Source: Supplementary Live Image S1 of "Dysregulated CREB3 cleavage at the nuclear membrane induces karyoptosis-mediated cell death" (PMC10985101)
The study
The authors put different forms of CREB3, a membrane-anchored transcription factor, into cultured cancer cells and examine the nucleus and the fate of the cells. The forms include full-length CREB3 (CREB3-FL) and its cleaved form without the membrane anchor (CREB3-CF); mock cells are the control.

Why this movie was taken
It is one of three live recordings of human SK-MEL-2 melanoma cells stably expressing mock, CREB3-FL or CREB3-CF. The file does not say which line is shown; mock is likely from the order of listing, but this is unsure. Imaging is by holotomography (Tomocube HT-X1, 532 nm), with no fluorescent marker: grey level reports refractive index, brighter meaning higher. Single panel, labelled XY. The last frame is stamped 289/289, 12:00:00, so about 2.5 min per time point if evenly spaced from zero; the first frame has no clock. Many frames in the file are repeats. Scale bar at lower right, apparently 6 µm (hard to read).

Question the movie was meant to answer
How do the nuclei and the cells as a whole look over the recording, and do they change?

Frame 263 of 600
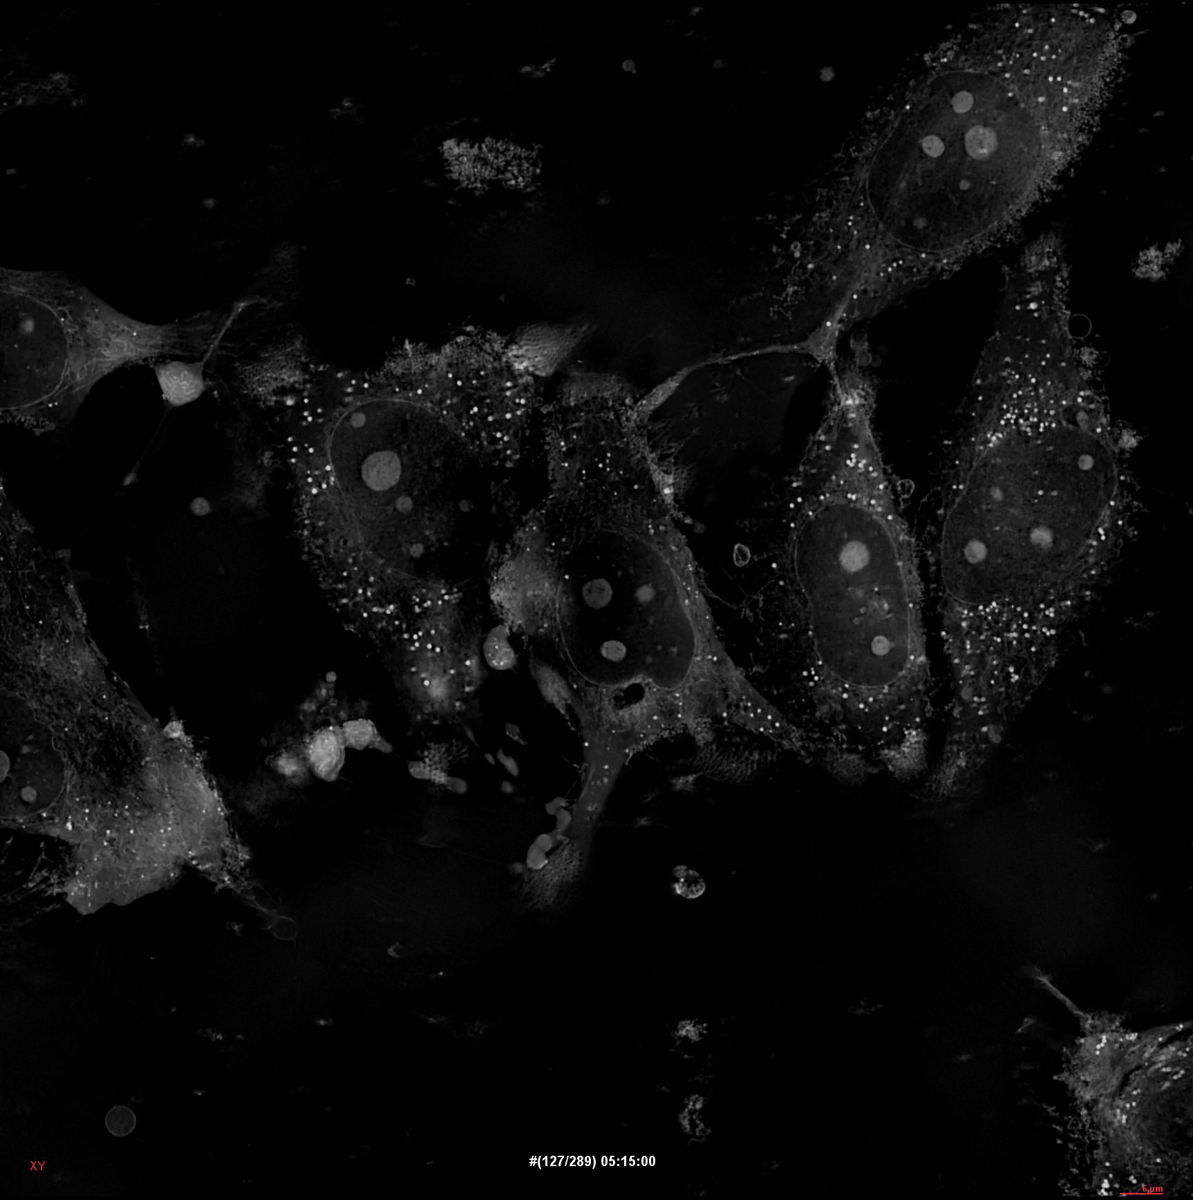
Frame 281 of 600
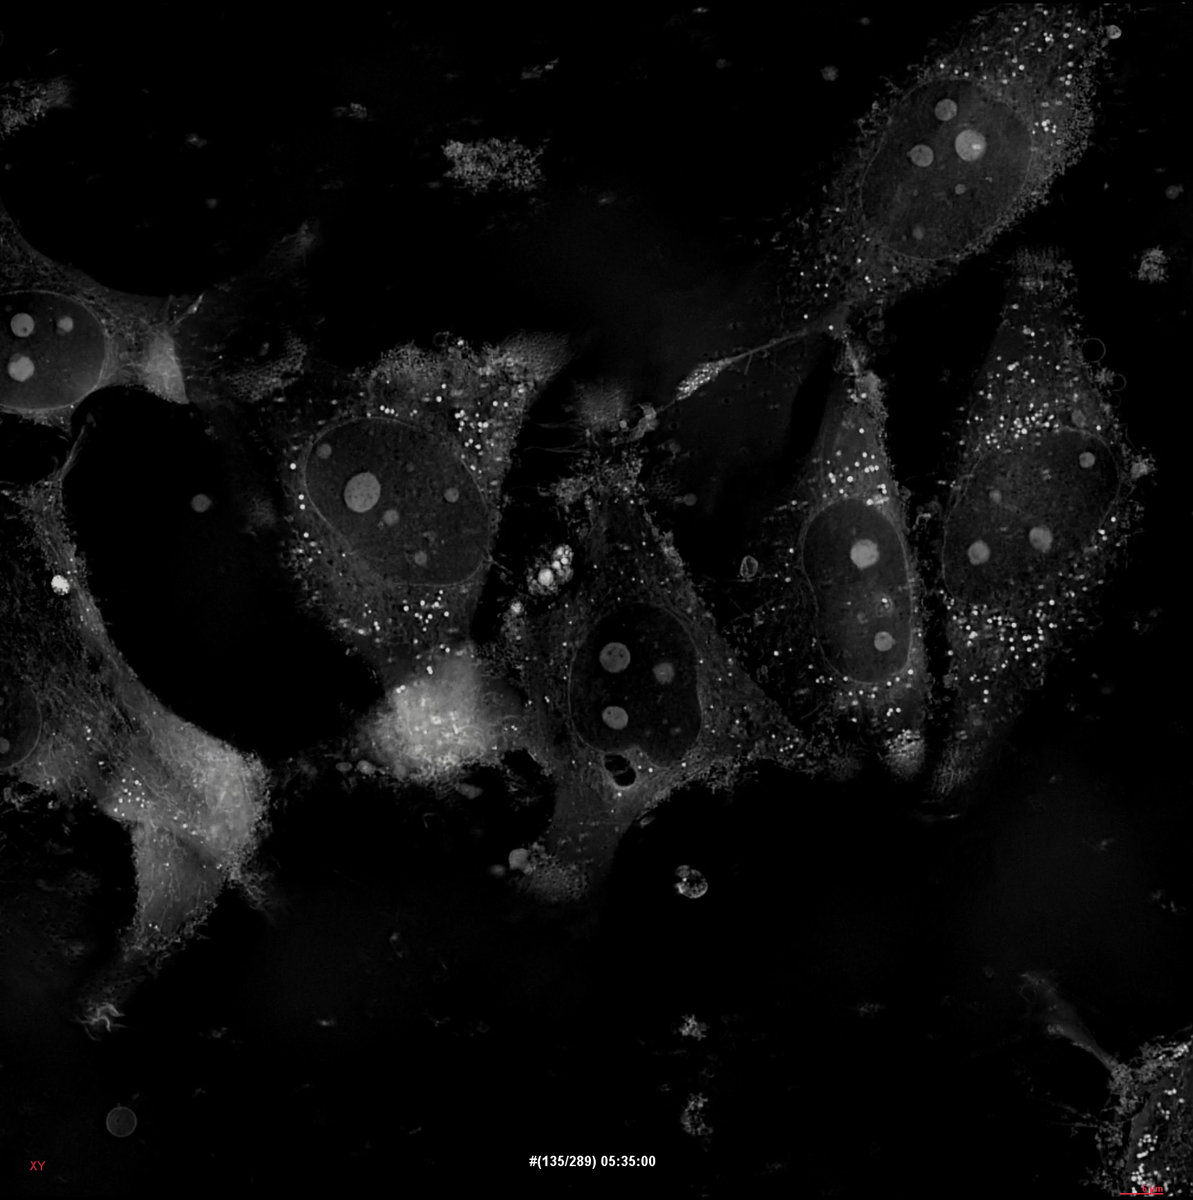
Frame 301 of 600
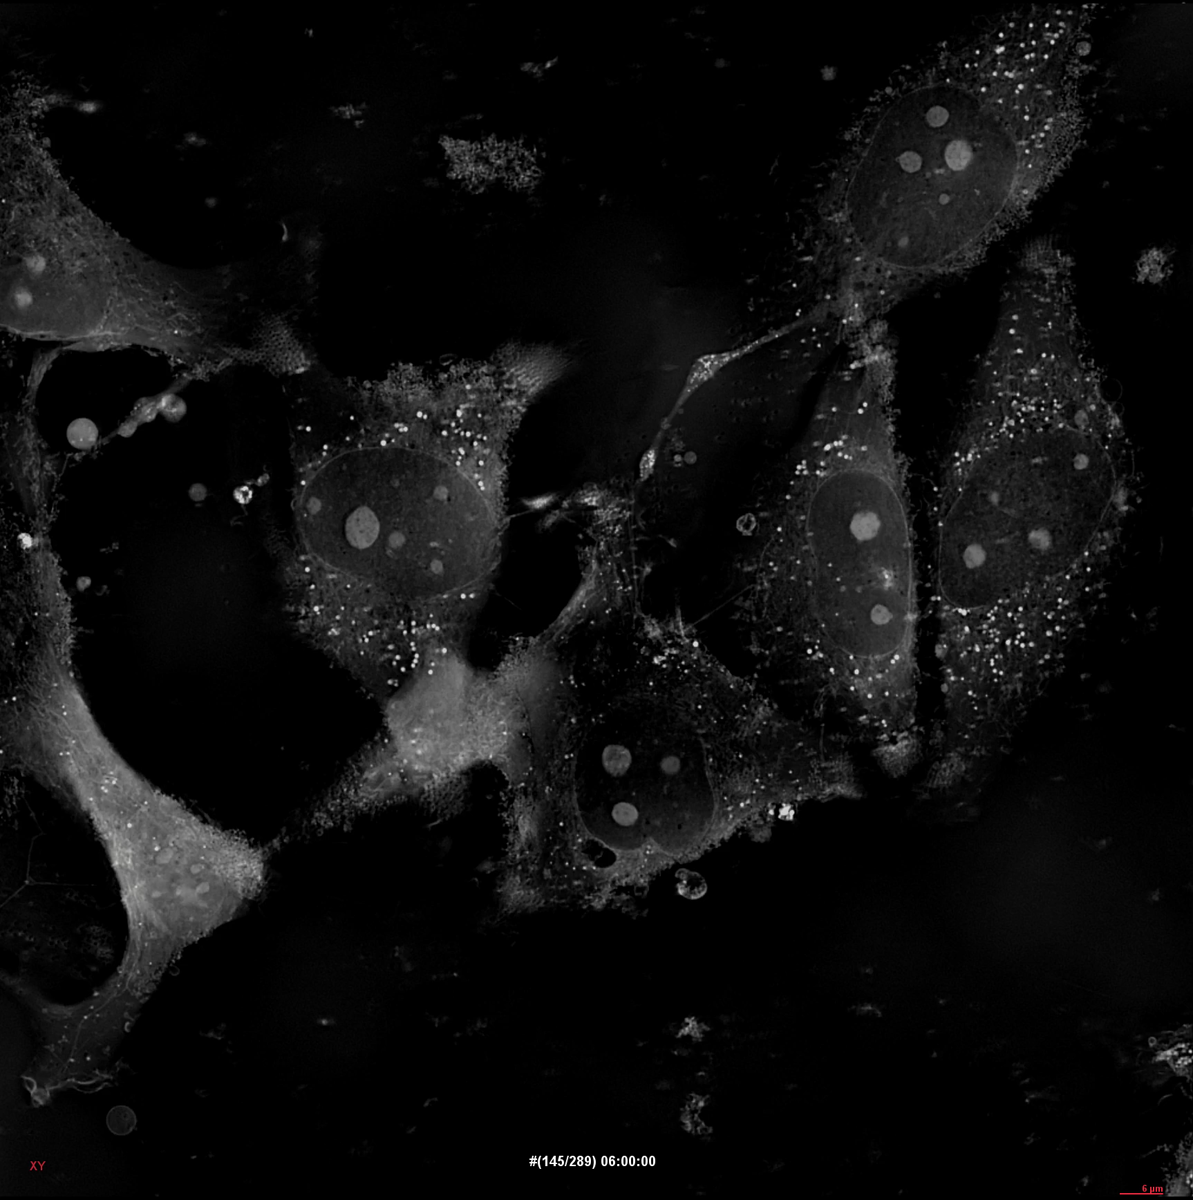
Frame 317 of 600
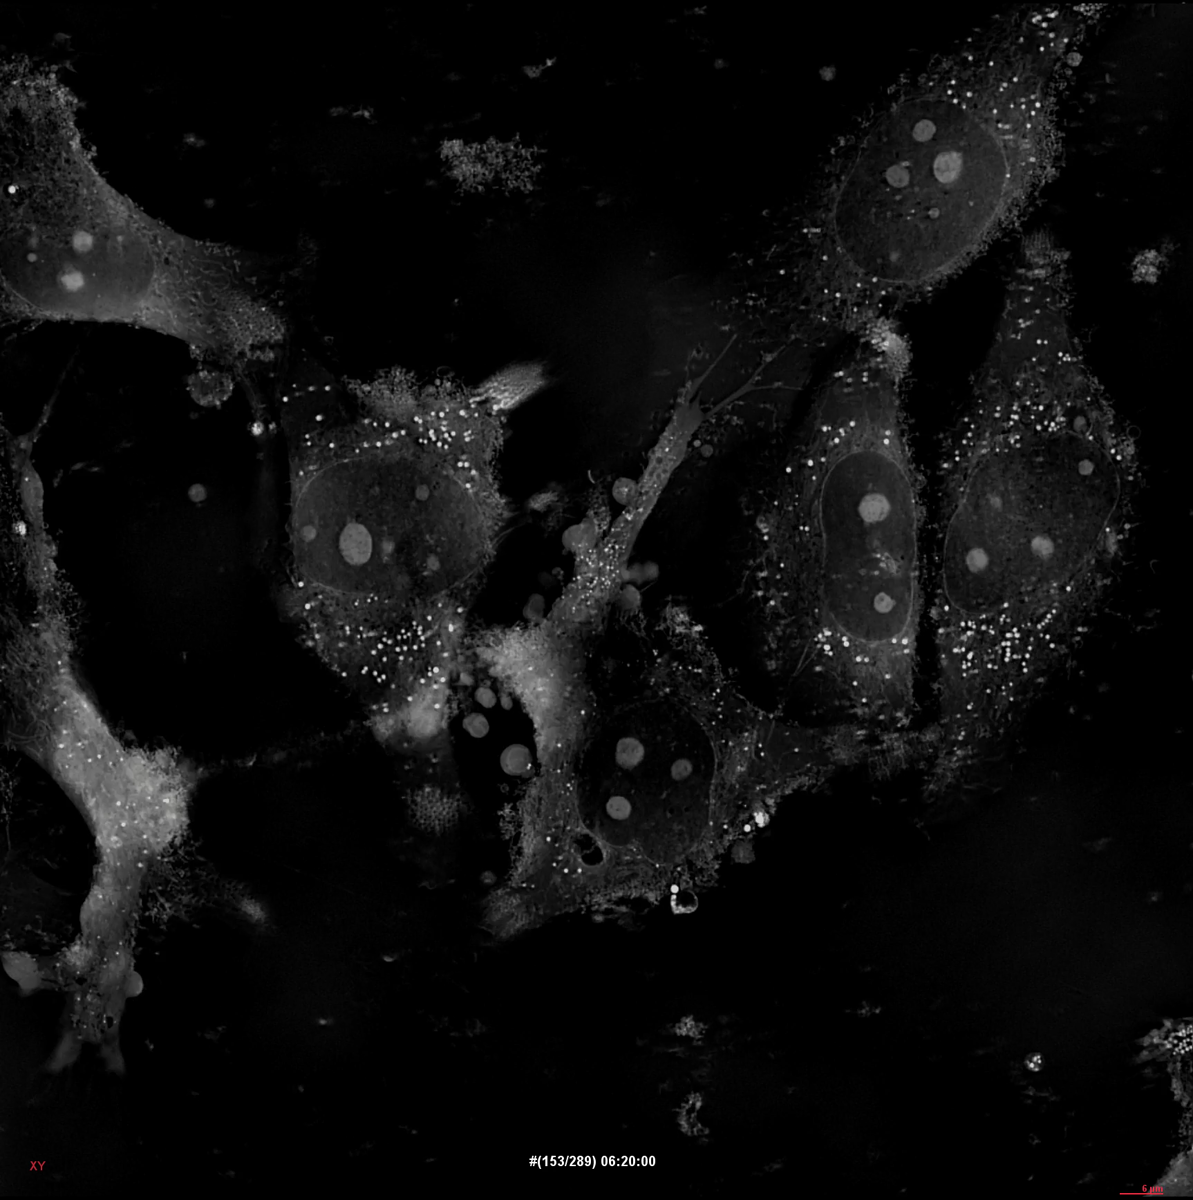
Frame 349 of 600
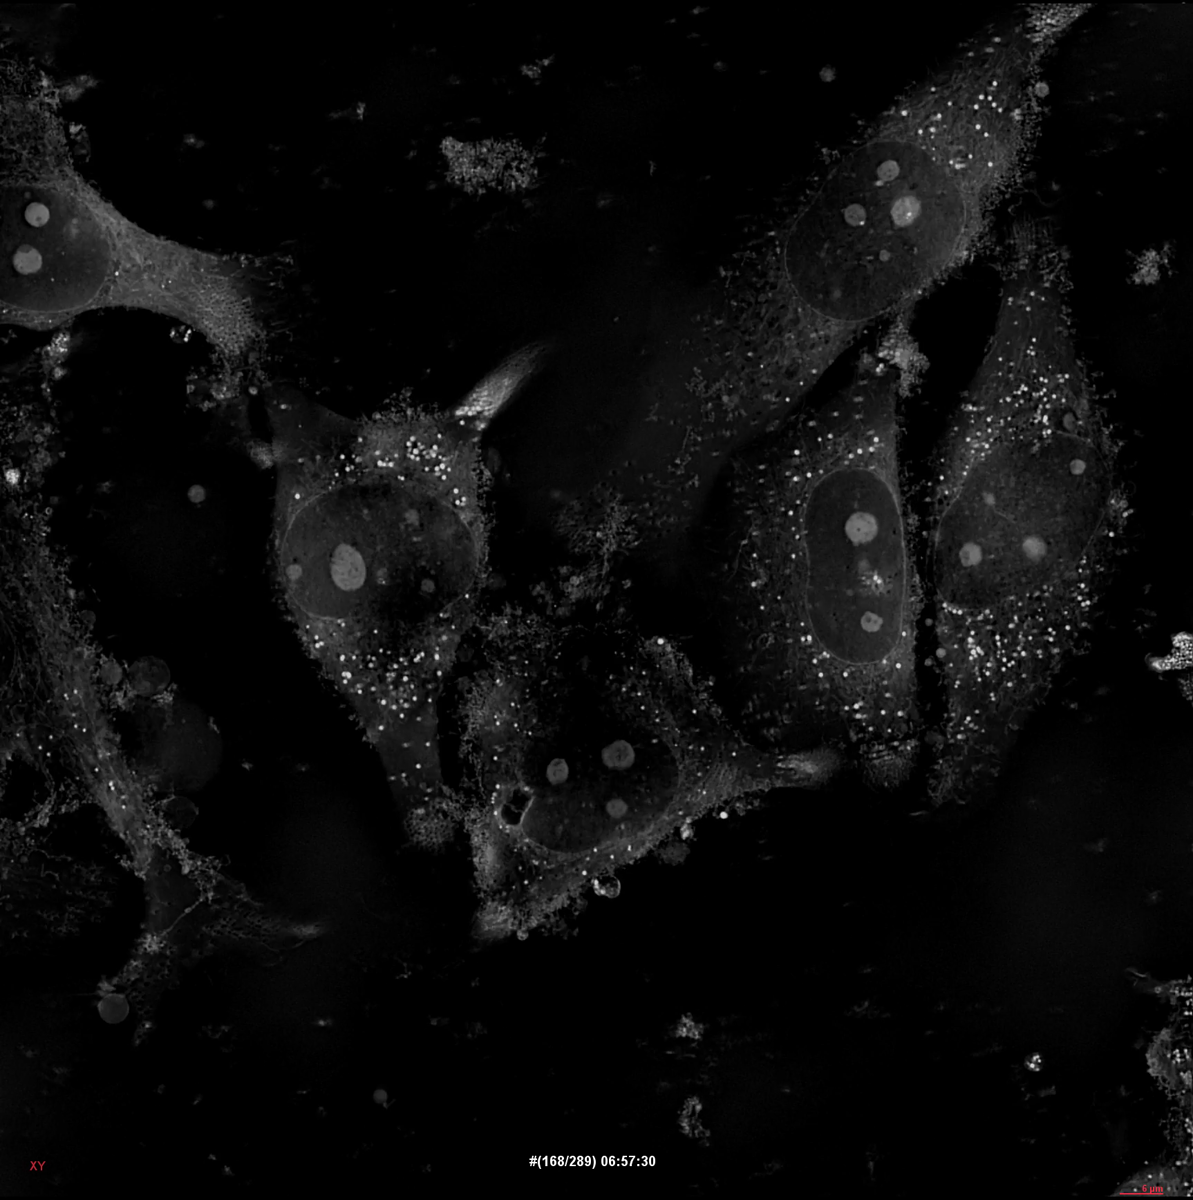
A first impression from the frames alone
Two presumed sister cells bleb and lose their contents in the same short interval, about 100 minutes after separating. Seen: both bodies re-spread by about 06:00, both bleb at 06:20-06:30, and both are pale, grainy remains at 06:50, while adjacent cells keep their contrast and sharp nuclei. Established: a fall in refractive index means loss of dry mass, and strong blebbing followed by such a loss marks membrane rupture. Inference: lysis this closely timed suggests inherited mitotic damage, a persisting cytoplasmic bridge, or a death signal passed through it. A faint link lies between them until about 06:30. The weak point is identity: the left body is continuous with the left neighbour's margin and no daughter nucleus is ever clear, so it could be a bystander or the neighbour's own thickened edge.

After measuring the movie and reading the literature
Two likely sister cells collapse together after division
In one of two divisions that could be followed, in a control melanoma culture, two bodies that look like the daughters blistered within one picture of each other and lost their image signal in the same few minutes about 100 minutes later, while nearby cells stayed intact; that they were sisters, and why they went together, is not shown.

A dividing cell's daughters stay joined for a time by a narrow bridge, and a fatal injury to one might reach the other. This movie may show that once: 1 pair, from 1 of 2 divisions that could be followed. The tests that would prove it, a 3D view, a bridge marker and a continuity test, cannot be run here. The one available test, repetition, came out against a rule: in the CREB3-FL movie both daughters survived.

The supplement names this movie as mock control. After removing repeats it has 289 images, one per 2.5 minutes. A round cell, intact at frame 255, breaks into lobes at 257, and two bright bodies lie left and right of its place by 267. That they are its daughters is inference. No nucleus is clear, the left one overlies a neighbour, and its signal later exceeds the mother's (254 against 242).

What is seen is a paired collapse. Blebs begin on the middle body at frame 315 and on the left at 317, and are withdrawn on both by 336. Both then lose their signal, with half-times of 405.5 and 405.9 minutes, though the left starts to fall first. Two neighbouring regions and the compact nucleus hold steady, which argues against refocus. Balloons and granular residue remain, and neither body returns. A single CREB3-CF cell shows the same look and a one-step fall. Lysis is the best reading; a change of height is unlikely but not excluded, as a background haze strengthens at the same time.

The cause is untested. The bodies touch until frame 303, and a faint, intermittent strand is last seen about frame 332, before the collapse. I put coupled daughters at about 50%. Separate sisters with matched damage, and a left body that belongs to the neighbour, are about 20% each. Before the collapse the two signals do not covary (r = -0.06), so only the timing of stages supports coupling.

In the passages and Fig. 3 the source paper uses the movies for nuclear rupture in CREB3-CF cells and does not mention this event. The nearest known case is fly testis, where joined germ cells die together with a fusome; fly follicle cells with open canals but no fusome die singly. What is left as new is one apparent pair in an untreated control human line, matched to minutes. The 3D stacks could settle who they were.

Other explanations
1. Separate sisters with matched inherited damage: about 20%. For: sister death times correlate. Against: reported correlation is moderate (r about 0.64), not obviously enough for minute-scale agreement.
2. Left body is the left neighbour's thickened edge, or the neighbour dies with one daughter: about 20%. For: continuous outline, no nucleus, left signal higher than the mother's. Against: a separate lobe is visible over the neighbour at 265-282 and a dim lamella survives after the collapse.
3. Failed cytokinesis, one two-lobed cell: an extreme form of the main account; cannot be separated here.
4. Both bodies left the plane: about 5%. For: single plane; the earlier drop at 257 partly reverses; haze near (300,850) grows at 338-342. Against: haze was present by frame 255, remains stay at both sites, nothing returns in 5 h.
5. Refocus, scaling or splicing: about 1%. Against: steady neighbours and nuclear contrast.
6. Shared outside insult: about 4%. Against: touching cells survive.

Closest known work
Nearest: PMC5577909 (opened by passages): in Drosophila testis all joined spermatogonia die synchronously even if only some have detectable DNA damage. Same: joined cells dying together. Differs: germline, fusome-dependent; follicle cells with ring canals but no fusome die singly, which counts against a simple open-bridge account.
PMC6299096 (opened by passages): HCT116 sisters, apoptosis times correlate (r about 0.64, 93 pairs), same fate about 80%. Differs: cisplatin, apoptosis, cell-intrinsic.
PMC6303304 (opened by passages): leukaemia sisters' time-to-death under vincristine strongly correlated. Differs: drug, non-adherent; no minute-scale lysis in the passages.
PMC9730121 (opened by passages): bridge lifetime only.
PMC10985101 (source): single CREB3-CF lysis.
Left as new: one apparent pair in an untreated control human line, matched to about 2.5 min with lytic-looking loss. Searches for death shared across a mammalian cytokinetic bridge returned no matching paper, which is not proof of absence.

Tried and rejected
Refocus or scaling: rejected by steady neighbours and nuclear contrast. Repeated frames giving false synchrony: removed by using 289 unique images. Departure to another height: looked for returning bodies to frame 599 and for haze; haze precedes the event, but it does strengthen at the collapse, so this is unlikely and not excluded. Signal covariation before collapse: tested and negative (r = -0.06), although no positive control was made for that measure. Paired death as a usual sequel of division: against, 2 of 2 daughters survive in S2. Dry mass: not possible from an 8-bit single plane.

